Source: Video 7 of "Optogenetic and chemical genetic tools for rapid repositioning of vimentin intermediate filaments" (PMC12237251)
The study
The authors build chemically and light-controlled systems that couple vimentin intermediate filaments to microtubule motors in cultured cells, and use them to study how vimentin relates to other cell structures.

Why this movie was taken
RNF26 is a previously described linker between endoplasmic reticulum (ER) sheets and vimentin. This is a live U2OS RNF26 knockout cell; a separate video shows a wild-type control. The cell expresses vimentin tagged with mCherry and SspB, a minus end-directed kinesin (ppKin14) fused to iLID and GFP (not displayed), and the ER marker Halo-KDEL. Blue light makes iLID bind SspB, which should attach the motor to vimentin. Left panel: Vim-mCh-SspB. Right panel: Halo-KDEL, same field. Contrast is inverted, so dark means more signal. The blue box marks the illuminated region (one 113-ms pulse every 4 s); the blue dot at top right marks the pulsing period. Spinning disc microscopy; clock in mm:ss, 00:00 to 20:00, about 20 s per movie frame judging from the frame count. Scale bar 20 µm.

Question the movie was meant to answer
Without RNF26, what happens to vimentin and to the ER, inside and outside the box, during local blue light?

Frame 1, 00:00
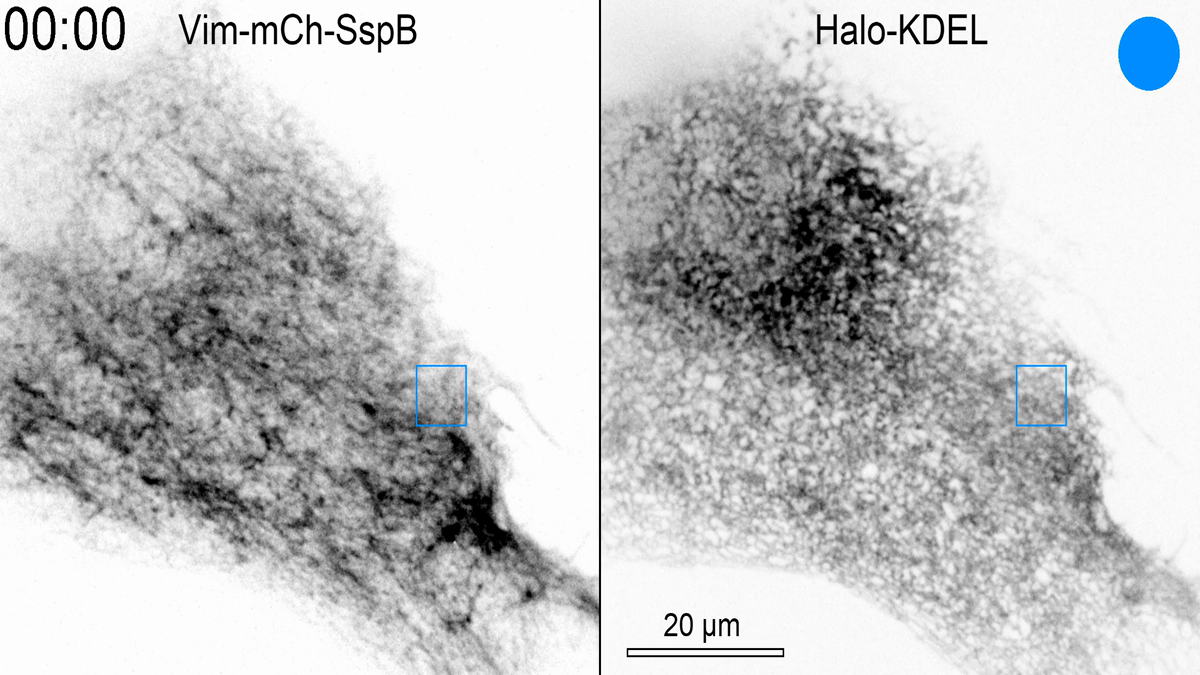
Vimentin forms a long-lived, flexible filament network spread through this U2OS cell, while the ER threads a continuous membrane system of tubules and sheets through the same cytoplasm. Microtubules, unlabelled here, serve as tracks for both. Normally vimentin is pushed outward mainly by kinesin-1, and RNF26 is reported to tie ER sheets to vimentin. This knockout cell lacks that linker. Blue light should make iLID bind SspB, loading ppKin14 onto the filaments so that the motors walk them toward microtubule minus ends, probably toward the cell centre. If RNF26 were the main coupling, vimentin should now move without dragging the ER along; if the ER still follows, other links or simple entanglement must hold the two together.

Pulsing is just starting, so this is effectively the resting state. Vimentin still reaches the cell margin as a fine mesh with thicker bundles, densest at the concave edge beside the process. The illuminated patch, roughly 6 by 8 µm near that edge, holds a modest, diffuse mesh bordered by denser bundles. The ER is a fine peripheral network, with a denser region deeper in the cell that is probably perinuclear. It fills the patch too, so without RNF26 it still extends to the periphery.

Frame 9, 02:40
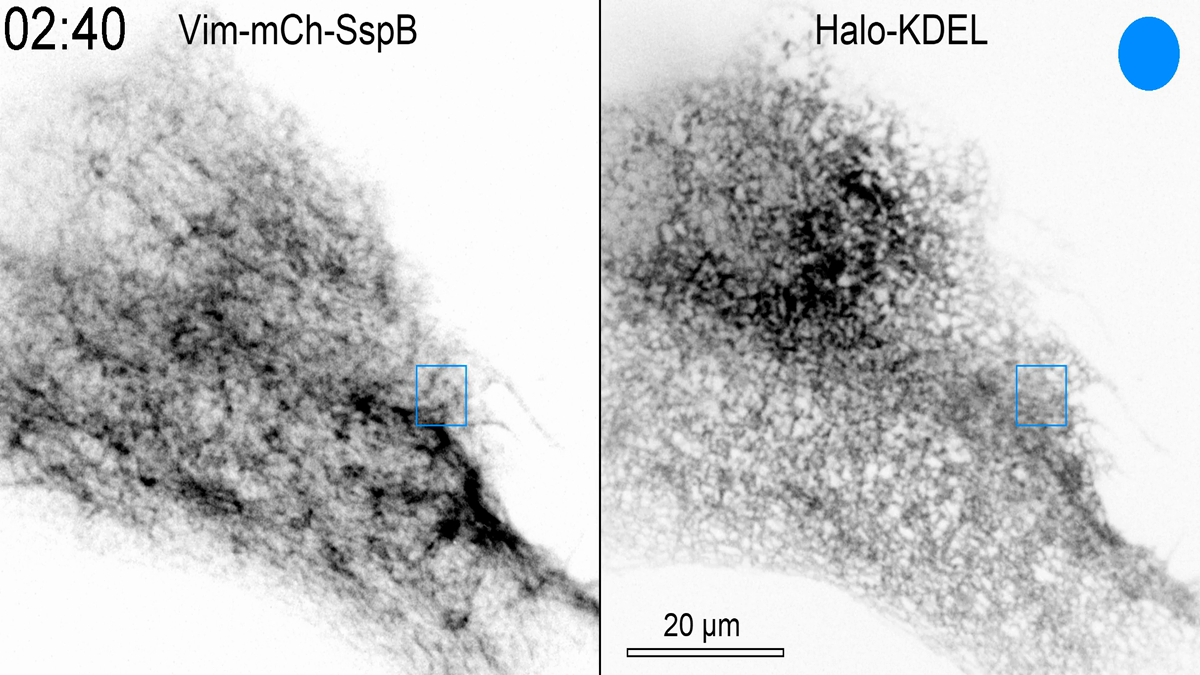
Vimentin is starting to redistribute around the illuminated patch, as expected if ppKin14 has been recruited to filaments there and is pulling on a connected network. By about 01:00 the bundle just below the patch is more compact. From about 01:40 a dense cluster grows on the patch's interior side, and by 02:40 it nearly joins a thick cable running along the concave margin into the process. Inside the patch, vimentin thins slightly on the outer side while it builds up on the inner side, so filaments are shifting through rather than leaving yet. The cable lies outside the light, so motor force is probably passed on through entangled filaments; the margin also draws in slightly here, and that could compact vimentin too.

The ER already moves with the vimentin. Just inside the patch both networks shift about 1 µm inward in the same direction, and along the cable they slide together by a similar amount; ER density inside the patch edge rises by about a fifth. RNF26 is therefore not needed for this early co-movement, although edge retraction or general cytoplasmic flow could carry both. The cytoplasm between cable and opposite margin hardly moves, so the whole cell is not drifting. The dense perinuclear region also creeps about 1 µm toward the patch; without frames before the light, that may be unrelated.

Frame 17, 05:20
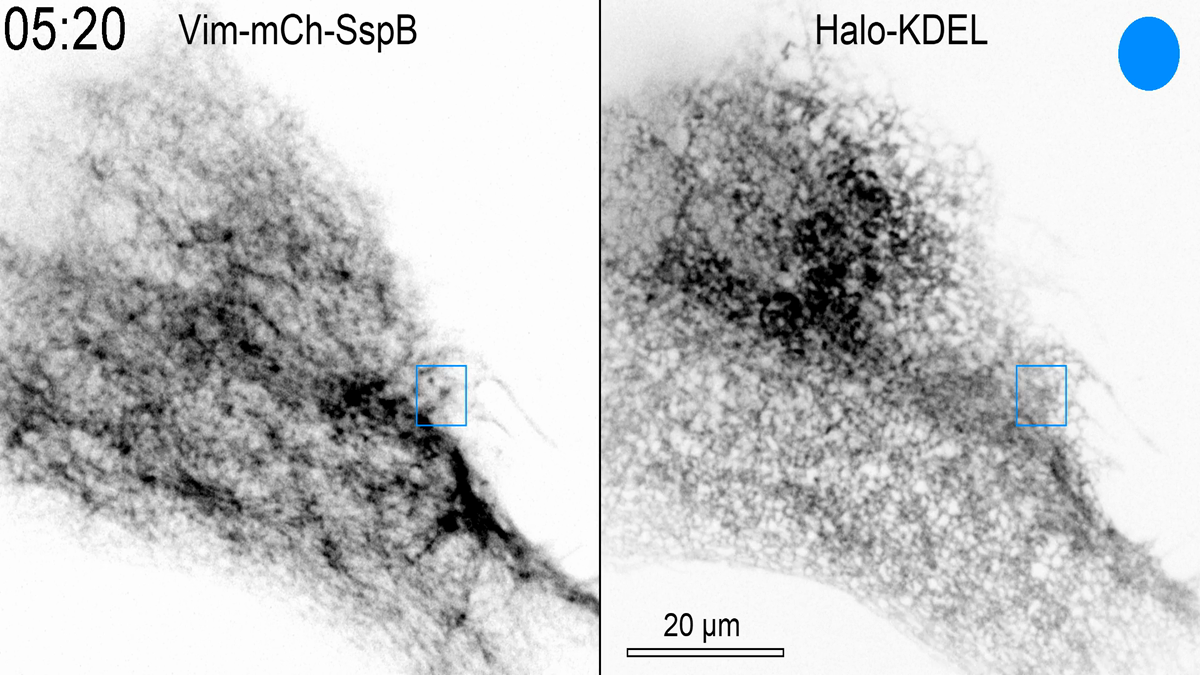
Vimentin is now being pulled across the illuminated patch and packed just inside it, as expected if ppKin14 keeps hauling filaments toward microtubule minus ends deeper in the cell. The outer half of the patch has lost more than half of its vimentin, leaving puncta and short fragments over a faint mesh by about 05:00, while the inner half is still as dense as at the start because filaments are passing through it. The remnants may be filaments that escaped recruitment or are held by the cortex. The cluster on the interior side broadens and darkens, and stays within several micrometres of the patch, probably because motors detach as iLID reverts outside the light and the surrounding mesh resists. The cable into the process persists and slides toward the cell interior, but its end nearest the patch thins, suggesting that filaments there are also being drawn away.

The ER follows the same pattern more weakly. It has thinned by about a third in the outer half of the patch and is undiminished in the inner half, and a dense ER band overlies the vimentin cluster and cable. Both networks again move inward together by just over 1 µm in this interval. Some membrane is therefore being carried with vimentin without RNF26, while a tubular network stays behind.

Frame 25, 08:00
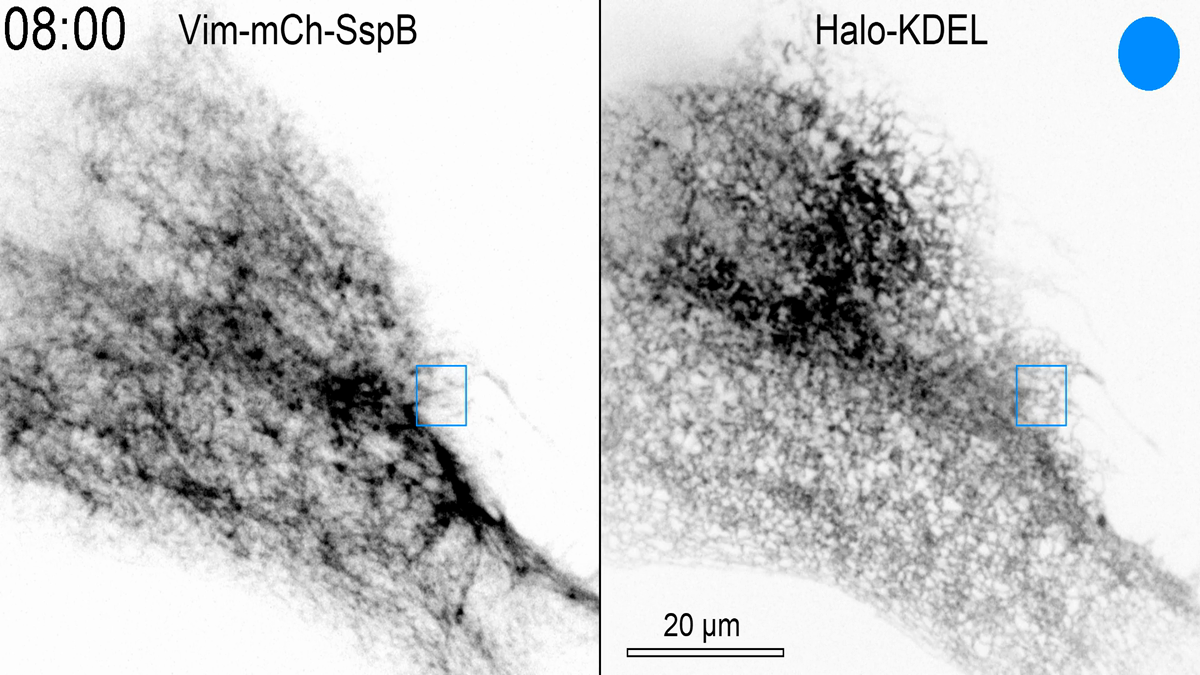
PpKin14-driven transport has now emptied most of the illuminated patch of vimentin. The puncta left at 05:20 fade until only faint, thin strands remain in its outer part by about 07:40, so most of those remnants were still movable; the dense inner corner is the last to clear. The cluster's centre advances only about 1 µm, but filaments between patch and cluster keep flowing inward at roughly 0.7 µm/min, so vimentin is piling up against a mesh that resists. The marginal cable straightens and darkens up to the patch's inner corner, while its thick part slides about 1.5 µm along its own axis toward the cluster. Pull transmitted through the network fits this; the concave margin beside the cable has also drawn in by 2–3 µm since the start, which could contribute.

The ER is leaving too. Its signal in the outer half of the patch has halved, and what remains is an open network of resolvable tubules. The dense ER band now lies over the vimentin cluster and cable, and moves inward with the filaments at nearly the same speed and in the same direction. Local dragging of dense ER by vimentin is the simplest reading, so substantial coupling survives without RNF26; thinning of the cell edge could account for part of the loss. Deeper, the perinuclear ER and the vimentin among it creep together toward the cluster.

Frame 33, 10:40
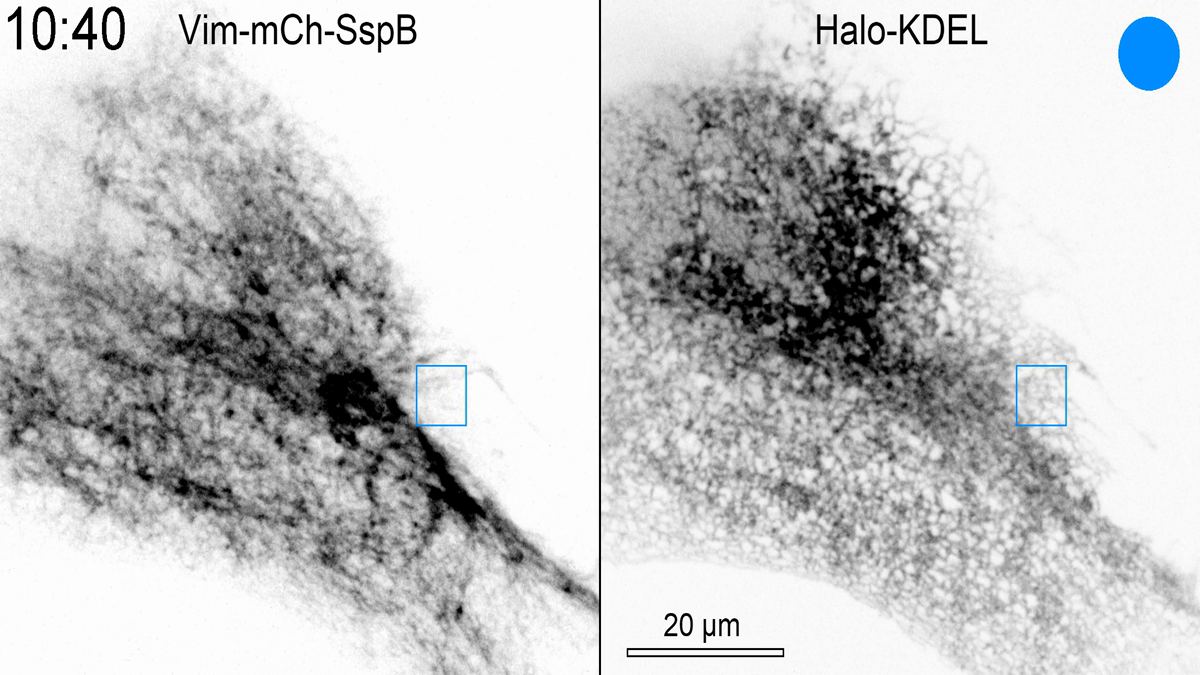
PpKin14 has little vimentin left to collect in the light, and the displaced filaments are now consolidating. The loose cluster just inside the patch becomes a compact, dense aggregate by about 09:00–09:40, while only faint strands remain within the patch, at less than a fifth of the starting signal. The aggregate's centre moves only about 1 µm, so the filaments are mainly packing. The marginal cable draws away from the patch's corner, slides about 2 µm toward the aggregate, straightens, and forms a nearly continuous strand with it by 10:20. This suggests tension passed through entangled filaments, with little direct motor pull in the dark.

Fine ER tubules still occupy the patch and a strip outside the cable, so the cable now lies inside the cell edge. Edge retraction, which has stopped here, does not explain the cable's continuing movement. ER signal in the patch has nevertheless fallen to about 40% of its start, and the outer limit of the dense ER retreats with the outer limit of vimentin. Dense ER is therefore being drawn off with the filaments while a tubular network stays. In the deeper cytoplasm, both ER and vimentin move more than 1 µm outward toward the aggregate, so material converges on it from two sides. A contracting, connected network could do this, though independent displacement of the perinuclear region would look the same.

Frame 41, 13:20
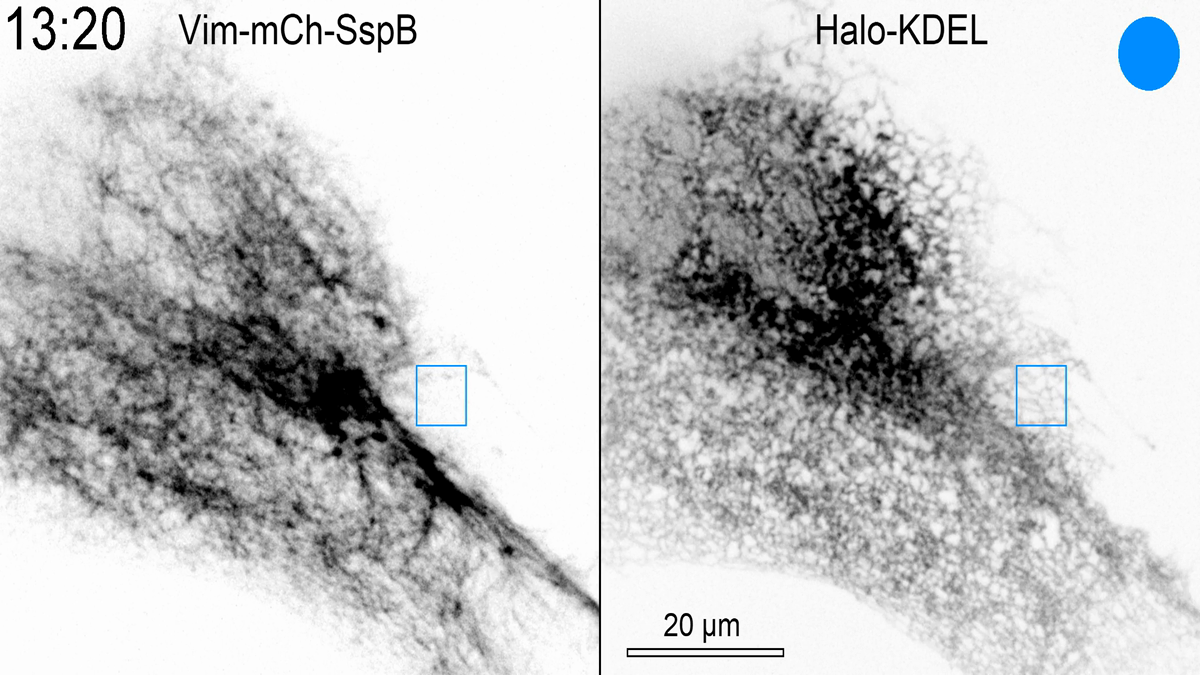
The vimentin pulled out earlier is now condensing under tension rather than travelling far. The aggregate beside the patch fills in, becoming more uniformly dense by about 12:00–13:00, and its outer edge shifts inward by only 1–2 µm. The band of filaments leading from it into the cell also darkens. The cable into the process tightens into a narrower, straighter strand that tapers into the aggregate while sliding toward it by nearly 2 µm, so filaments are being reeled in from the process rather than held fast there. Inside the patch, the last strands are nearly gone. Ongoing pulses probably catch any vimentin that re-enters, although slow filament turnover alone could also keep it empty.

The ER loss in the patch is now reaching its limit: about a quarter of the starting signal remains, as a sparse network of tubules spanning the patch and the strip outside the cable. The dense ER band keeps pace with vimentin, its outer limit withdrawing 2–3 µm and its membrane sliding along the cable with the filaments. So the ER behaves as two parts, a dense part that travels with vimentin and peripheral tubules that hold without it, probably through microtubules or the plasma membrane. The dense deeper ER reaches slightly farther toward the aggregate and already overlaps its inner part.

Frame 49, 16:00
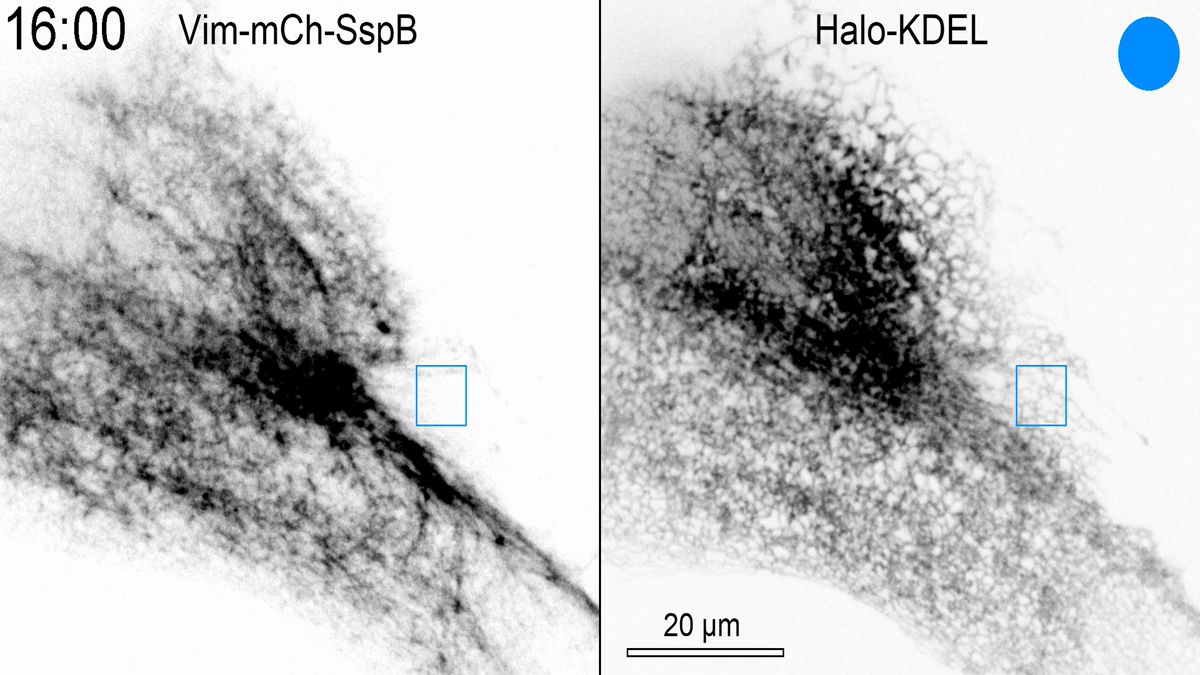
The vimentin aggregate is growing inward, so transport has not fully stalled. From about 14:20 its inner side fills in and merges with the band leading into the cell. The dense mass extends roughly 3–4 µm deeper by 16:00, while its side facing the patch moves less than 1 µm. Residual motor activity or elastic recoil of the tensed network could drive the inward movement. The cable still joins the aggregate and keeps sliding toward it, but splits into parallel strands near it; a bundle in the neighbouring lobe becomes straighter and more distinct, suggesting that tension reaches filaments outside the light.

The patch remains nearly vimentin-free, and the ER tubules crossing it have stopped thinning, so this residual network is stable without vimentin. Along the cable and at the aggregate's outer edge, ER and vimentin still move inward together. A paler ER gap begins to open between patch and aggregate. Deeper in, the dense ER darkens where it overlaps the aggregate. There the ER and the vimentin among it both move about 1 µm outward, so they do not approach each other: both networks converge on the aggregate, from the periphery and from the cell interior. This fits a connected network contracting toward a dense centre, with membrane carried along; perinuclear movement of its own, unrelated to the pull, remains possible.

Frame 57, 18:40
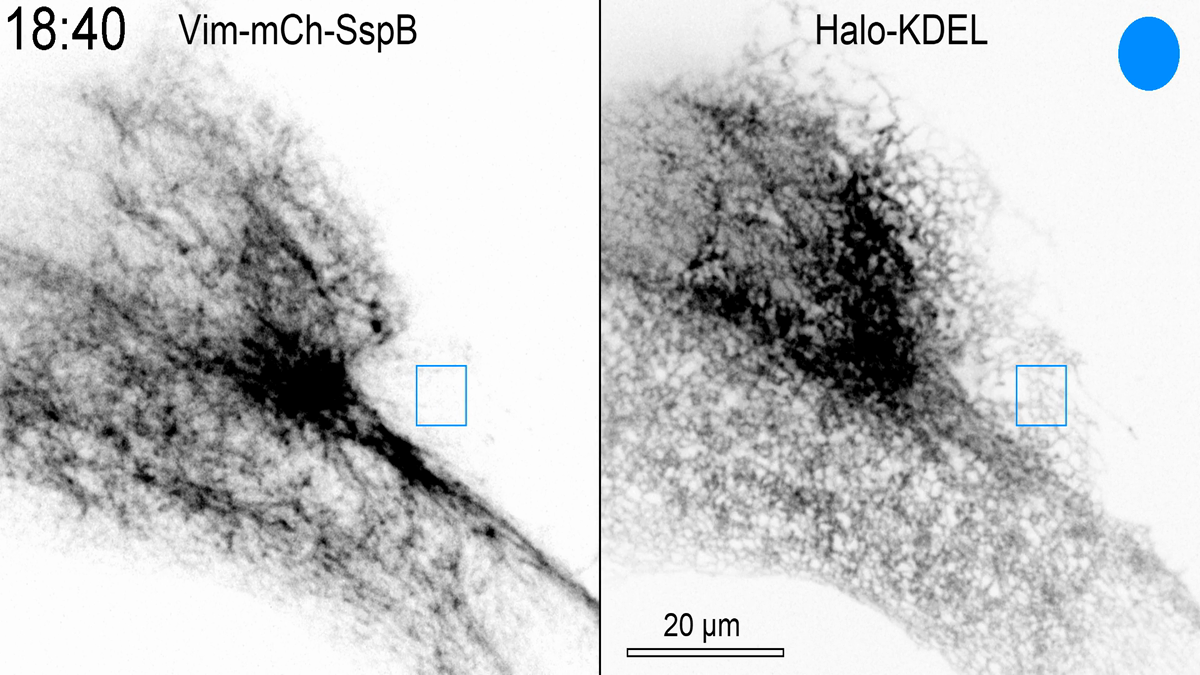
The vimentin aggregate is being drawn deeper while it reorganises the filaments around it, as expected for a tensed, entangled network. It shifts inward by only about 2 µm, and from about 17:20 its inner side becomes star-like, with short strands fanning into the surrounding mesh. The cable's parallel strands come together near the aggregate and slide toward it by about 2 µm, widening the vimentin-free zone beside the patch. In the neighbouring lobe, the lower border curves and a thin strand links it to the aggregate, so pull probably reaches filaments outside the light. Slow drift of the whole cell margin is less likely, because ER still lies beyond this border.

ER tubules still cross the empty patch at a steady density, so vimentin is not needed to hold them there over minutes. Between patch and aggregate, however, the ER has opened into a sparse notch whose inner limit follows the vimentin edge, and dense ER slides along the cable almost as far as the filaments do. The outer front of the dense ER over the aggregate also draws in by about 1 µm as the aggregate retreats. RNF26-independent coupling of dense ER to vimentin therefore looks real in this cell, through other linkers or simple entanglement.

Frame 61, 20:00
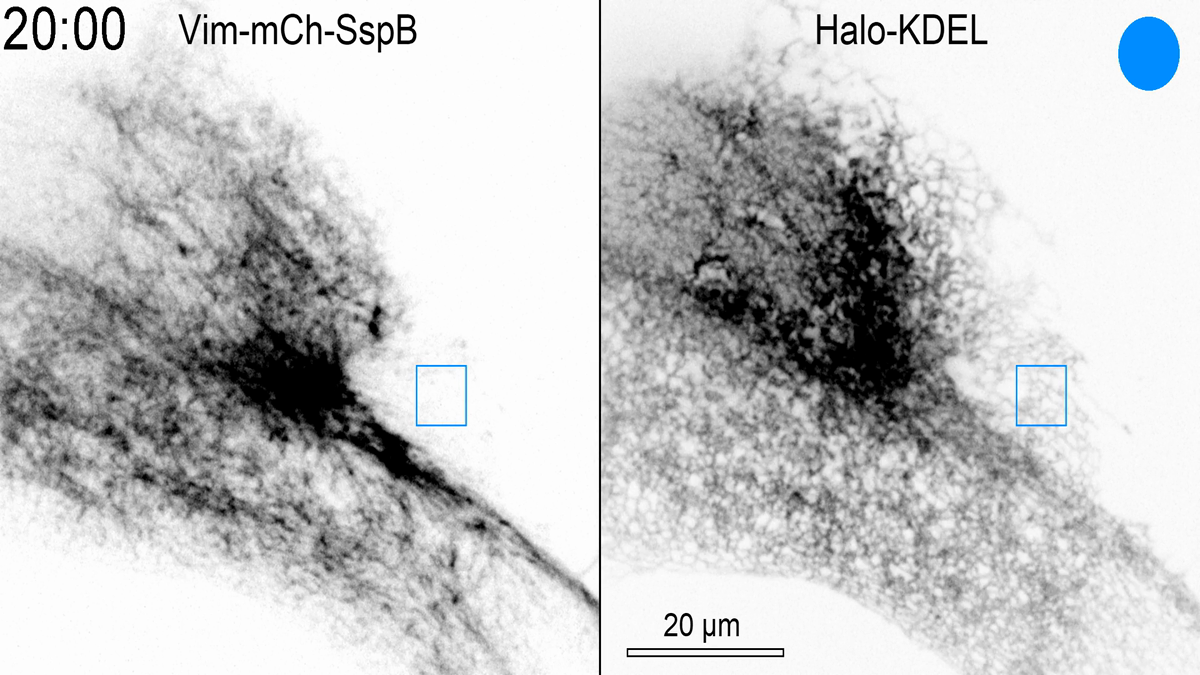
Tension in the vimentin network is now mostly rearranging filaments that have already been displaced. The aggregate hardly moves, but the thick part of the cable slides just over 1 µm toward it in 80 s while the stretch leading into the process thins. Filaments from the process are therefore still being reeled in, by residual motor activity or network recoil. In the neighbouring lobe, the oblique bundle breaks up and the thin strand to the aggregate fades, so that link slipped, remodelled or left the focal plane; the pull I inferred there was not lasting.

ER tubules still cross the vimentin-free patch at 20:00, at about a quarter of the starting signal. The sparse notch between patch and aggregate remains, bounded by the vimentin edge, and the ER over the cable follows it inward by about 1 µm, only slightly less than the filaments. The dense ER still overlaps the aggregate with no measurable loss. In this RNF26 knockout cell, vimentin was cleared from the patch and much of the dense ER went with it, while a sparse tubular network stayed. RNF26 is therefore not required for ER and vimentin to move together here; whether it strengthens that coupling needs the wild-type comparison.

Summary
In this RNF26 knockout cell, local blue light should attach ppKin14 to vimentin and drive filaments toward microtubule minus ends; motors and microtubules are not shown. At 00:00, vimentin and ER both occupy the patch. From about 01:40, vimentin gathers on the patch's interior side. By 05:20 the outer half of the patch has lost more than half of its vimentin, and by 10:40 less than a fifth of the patch's vimentin signal remains. The displaced filaments condense into an aggregate by 10:40, which grows and shifts deeper, ending well outside the light by 20:00. A cable from the process straightens, joins the aggregate and slides toward it throughout, so force probably spreads through entangled filaments. The ER follows. Its patch signal falls from about 04:00–05:00 to roughly a quarter by 13:20, then holds steady as a sparse tubular network. Dense ER slides inward with the cable and the aggregate's edge, in the same direction and at nearly the same speed as vimentin. Deep ER and vimentin creep outward together, so both networks converge on the aggregate.

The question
Inside the box, vimentin is almost completely cleared (05:20, 10:40, 13:20), and ER falls by about three quarters with some delay, leaving stable tubules (13:20, 20:00). Outside, vimentin builds the aggregate and cable (10:40, 16:00, 20:00), dense ER moves with both, and a sparse ER notch opens behind them (18:40). The cytoplasm toward the opposite margin barely moves and keeps its ER signal, so bleaching or drift does not explain this; leakage of vimentin signal into the ER channel could explain at most about a quarter of the loss. RNF26 is thus not required for ER to move with vimentin in this cell. In the paper's wild-type cell (Video 6), the box loses about 90% of its vimentin and about 40% of its ER, and dense ER also condenses inward. This pair therefore shows no sign that coupling is weaker without RNF26, but one cell each, with different shapes and starting ER, cannot measure its contribution.

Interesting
1. The aggregate keeps moving inward by several micrometres from 10:40 to 20:00, outside the light, and the cable slides toward it. Motors may stay bound briefly or rebind, or network tension may pull; the movement is clear, its cause is not. Stopping illumination midway, imaging ppKin14, or cutting the cable with a laser would separate these.

2. Dense ER leaves with vimentin while sparse tubules stay. Other linkers or entanglement could drag sheets or tight meshes, while tubules are probably held by microtubules or the plasma membrane. Loss of RNF26 is reported to let ER sheets spread to the periphery (PMC10505911), which might offer more draggable membrane. I am fairly sure of the two behaviours, unsure that the dense part is sheets. Sheet and tubule markers, with quantification in both genotypes, would test this.

3. Perinuclear ER and the vimentin among it move together by several micrometres toward the aggregate over 20 min, opposite to the motor-driven flow from the patch. A contracting network pulling from both sides would do this, but so could unrelated movement of the cell centre, because no frames precede the light. Imaging the nucleus before illumination, and unilluminated cells, would decide.

